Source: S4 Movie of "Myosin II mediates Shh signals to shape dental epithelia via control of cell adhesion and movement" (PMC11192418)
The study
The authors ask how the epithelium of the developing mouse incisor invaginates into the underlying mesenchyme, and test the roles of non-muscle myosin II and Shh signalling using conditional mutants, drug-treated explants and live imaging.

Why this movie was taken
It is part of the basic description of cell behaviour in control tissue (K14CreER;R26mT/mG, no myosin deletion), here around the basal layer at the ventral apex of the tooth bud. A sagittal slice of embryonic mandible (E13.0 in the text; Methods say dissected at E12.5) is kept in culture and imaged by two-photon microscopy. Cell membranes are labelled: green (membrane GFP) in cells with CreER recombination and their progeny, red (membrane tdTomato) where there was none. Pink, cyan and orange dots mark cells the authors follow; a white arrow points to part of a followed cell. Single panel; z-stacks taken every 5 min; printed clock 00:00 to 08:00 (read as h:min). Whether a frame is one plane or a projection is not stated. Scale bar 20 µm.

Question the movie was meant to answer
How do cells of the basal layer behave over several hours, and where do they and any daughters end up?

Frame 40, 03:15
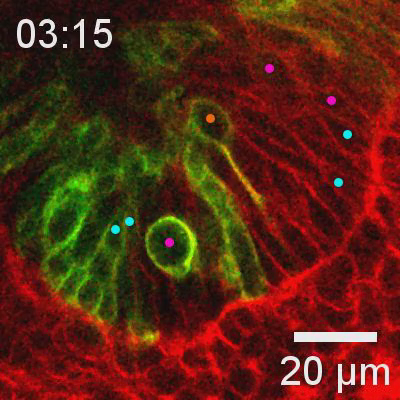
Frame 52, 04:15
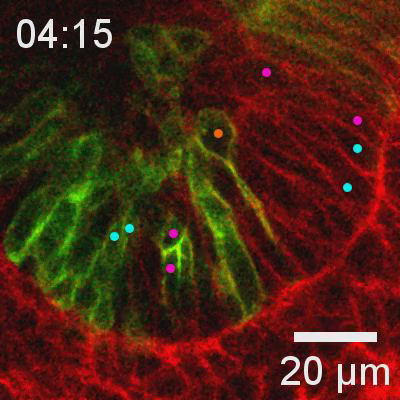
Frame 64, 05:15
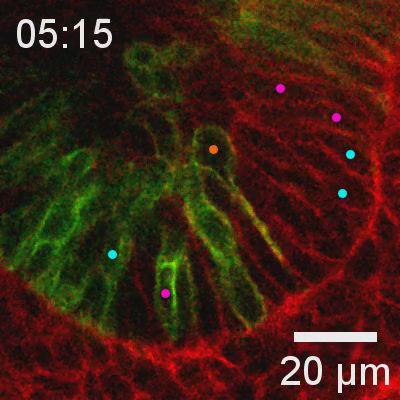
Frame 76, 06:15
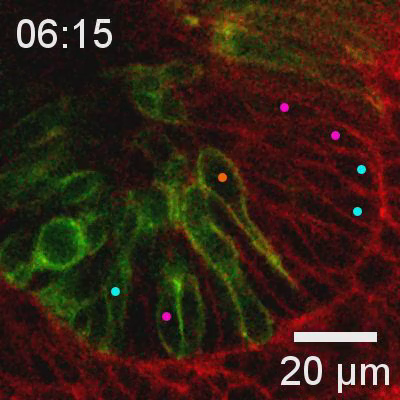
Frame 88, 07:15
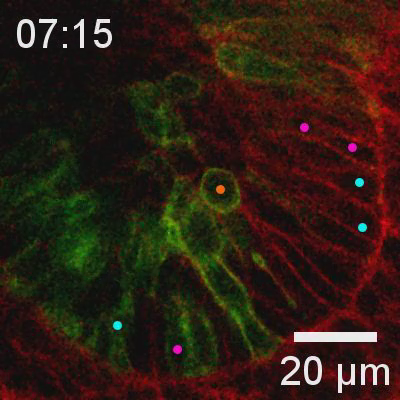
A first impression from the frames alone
The inner daughter may have reinserted beside its sister: three GFP cells are expected, but only two columnar profiles remain. Seen: before mitosis two GFP cells share a bright lengthwise border. One rounds and divides (03:20), so three GFP cells should follow. At 03:35 two rounded daughters are clear and the neighbour is not resolved. By 03:50-04:00 the inner daughter's rounded profile has shrunk, while a new slender outline appears along the flank side of the basal daughter. At 04:15-05:15 this outline runs down from the level of the inner daughter, the cross-membrane caps only the basal daughter, and by 06:15 two full-length profiles lie side by side. Inference: the slender profile could be the squeezed neighbour expanding again, as the notes favour, or the inner daughter sending a process down beside its sister and moving its body into it. The inner profile shrinks as the slender one appears, which keeps reinsertion open. One of the three cells is unaccounted for. If the inner daughter reinserted, a division along the apicobasal axis would still give two basal cells.

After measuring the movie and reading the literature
Squeezed neighbour probably re-expands; no daughter reinsertion seen
In one division at the tip of a mouse tooth bud, a labelled cell that rounds up flattens its labelled neighbour into a sliver that later swells back, and this best explains the thin cell outline that had suggested the upper daughter slipped down.

This concerns one division in one movie, and the test that would settle it, following the cells through the z-stack, cannot be run on the published file.

At the tip of the developing incisor bud, two green-labelled columnar cells lie side by side, joined by a bright border. One rounds up and divides almost vertically at 03:20. Three green cells should follow, yet two long profiles remain at the end (three walls in 11 of 11 sampled frames). The first reader asked whether the inner daughter had slid back into the basal layer beside its sister.

The sequence is real, but the missing cell is not missing. The neighbour is pressed flat when its partner rounds, first a crescent, then a shoulder on the right wall. The distance from border to outer wall falls from about 20 pixels to 9, is not reliably resolved for about an hour (the neighbour's lumen for 35 minutes), then grows from 12 to 20-24 on the same side. The border stays about twice as bright as the opposite wall, like the new two-membrane cap between the daughters and unlike the inner daughter's single walls. It is already doubled at the furrow stage, before a daughter could have sent down a process. Earlier, the same neighbour was indented by another rounding cell and recovered.

Around 04:10-04:25 all three cells appear at once: basal daughter under its cap, slender cell on the flank, and inner daughter above, behind a bright wall. Later the inner profile dims, but green signal above the cap still exceeds both background and a blur control.

Some evidence runs the other way. The flank wall is lost during and after division, signal just outside the border drops at 03:20-03:30, a few single-frame brightness ratios fall to 1.4-1.6, and the inner outline shrinks as the slender one appears.

The paper's reinsertions look different in 2 of 2 movies. In S3 a process continuous with the inner body appears about two hours after division; in S5 the upper daughter descends bodily. The slender outline here appears within 30-50 minutes. The S3 delay also means that the authors' 95 minutes of marking cannot exclude a later, out-of-plane reinsertion.

The source paper already states that inner daughters may enter the suprabasal layer or reinsert, citing this movie among others. Related returns are described in intestinal organoids.

I conclude that the slender cell is the old neighbour re-expanding (about 85%, inferred). That rounding causes the flattening is untested. Nothing new remains.

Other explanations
1. The slender profile is the inner daughter, reinserted (first reader). For: its outline shrinks in 45-48 as the slender one appears, and the neighbour's lumen is then unresolved. Against: both coexist behind a bright wall in 51-54; the double wall predates cytokinesis; the timing is early. The slender outline appears 30-50 min after division, whereas in S3 the process appears about 2 h after division and reaches the basement membrane some 40 min later, continuous with the inner body, and in S5 descent is seen about 65-110 min after division. About 7%.
2. The slender profile is another GFP cell moving in from a different plane. For: the 35-min gap. Against: same side, unbroken border. About 7%.
3. Drift or splicing artefact: largest border step 7 px, smooth change. About 1%.
Separate question: did the inner daughter reinsert later, in another plane? Untested. Because S3 took 2.5-3 h, the authors' 95 min of marking is too short to exclude it; only two basal profiles are seen in plane to frame 84. About 10%, on top of rival 1 only in part.

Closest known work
Nearest: PMC11192418 (source, opened in part), which reports reinsertion and shows it in S3 and S5. It leaves this daughter's fate unstated; nothing new of substance remains.
PMC12324399 (opened in part): organoid mitotic cells withdraw from the basal plane, daughters reinsert and neighbours rearrange. Same kind of event, other tissue.
PMC5702049 (opened in part): organoid sisters stay adjacent or are separated by a neighbour; basal process tethering. Reinsertion is shown there.
PMC6959978 (opened in part): in epidermis a basal endfoot predicts planar correction; perpendicular divisions almost never make basal contact.
PMC4696517 (abstract only): mitotic cells round against lateral confinement.

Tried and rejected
The S3 mitotic cell as a control for one-sided wall brightness failed, because a bright blob sits in its wall. An orange rounded cell gave walls of 51-91 without strong one-sided doubling, but it is dimmer. Flank-wall detections at frames 46-47 were discarded. Slender-lumen intensities in a check were not used (window straddles the bright border), and cap tracking there jumps after frame 74. Searches for ureteric-bud mitotic dispersal returned no relevant paper.

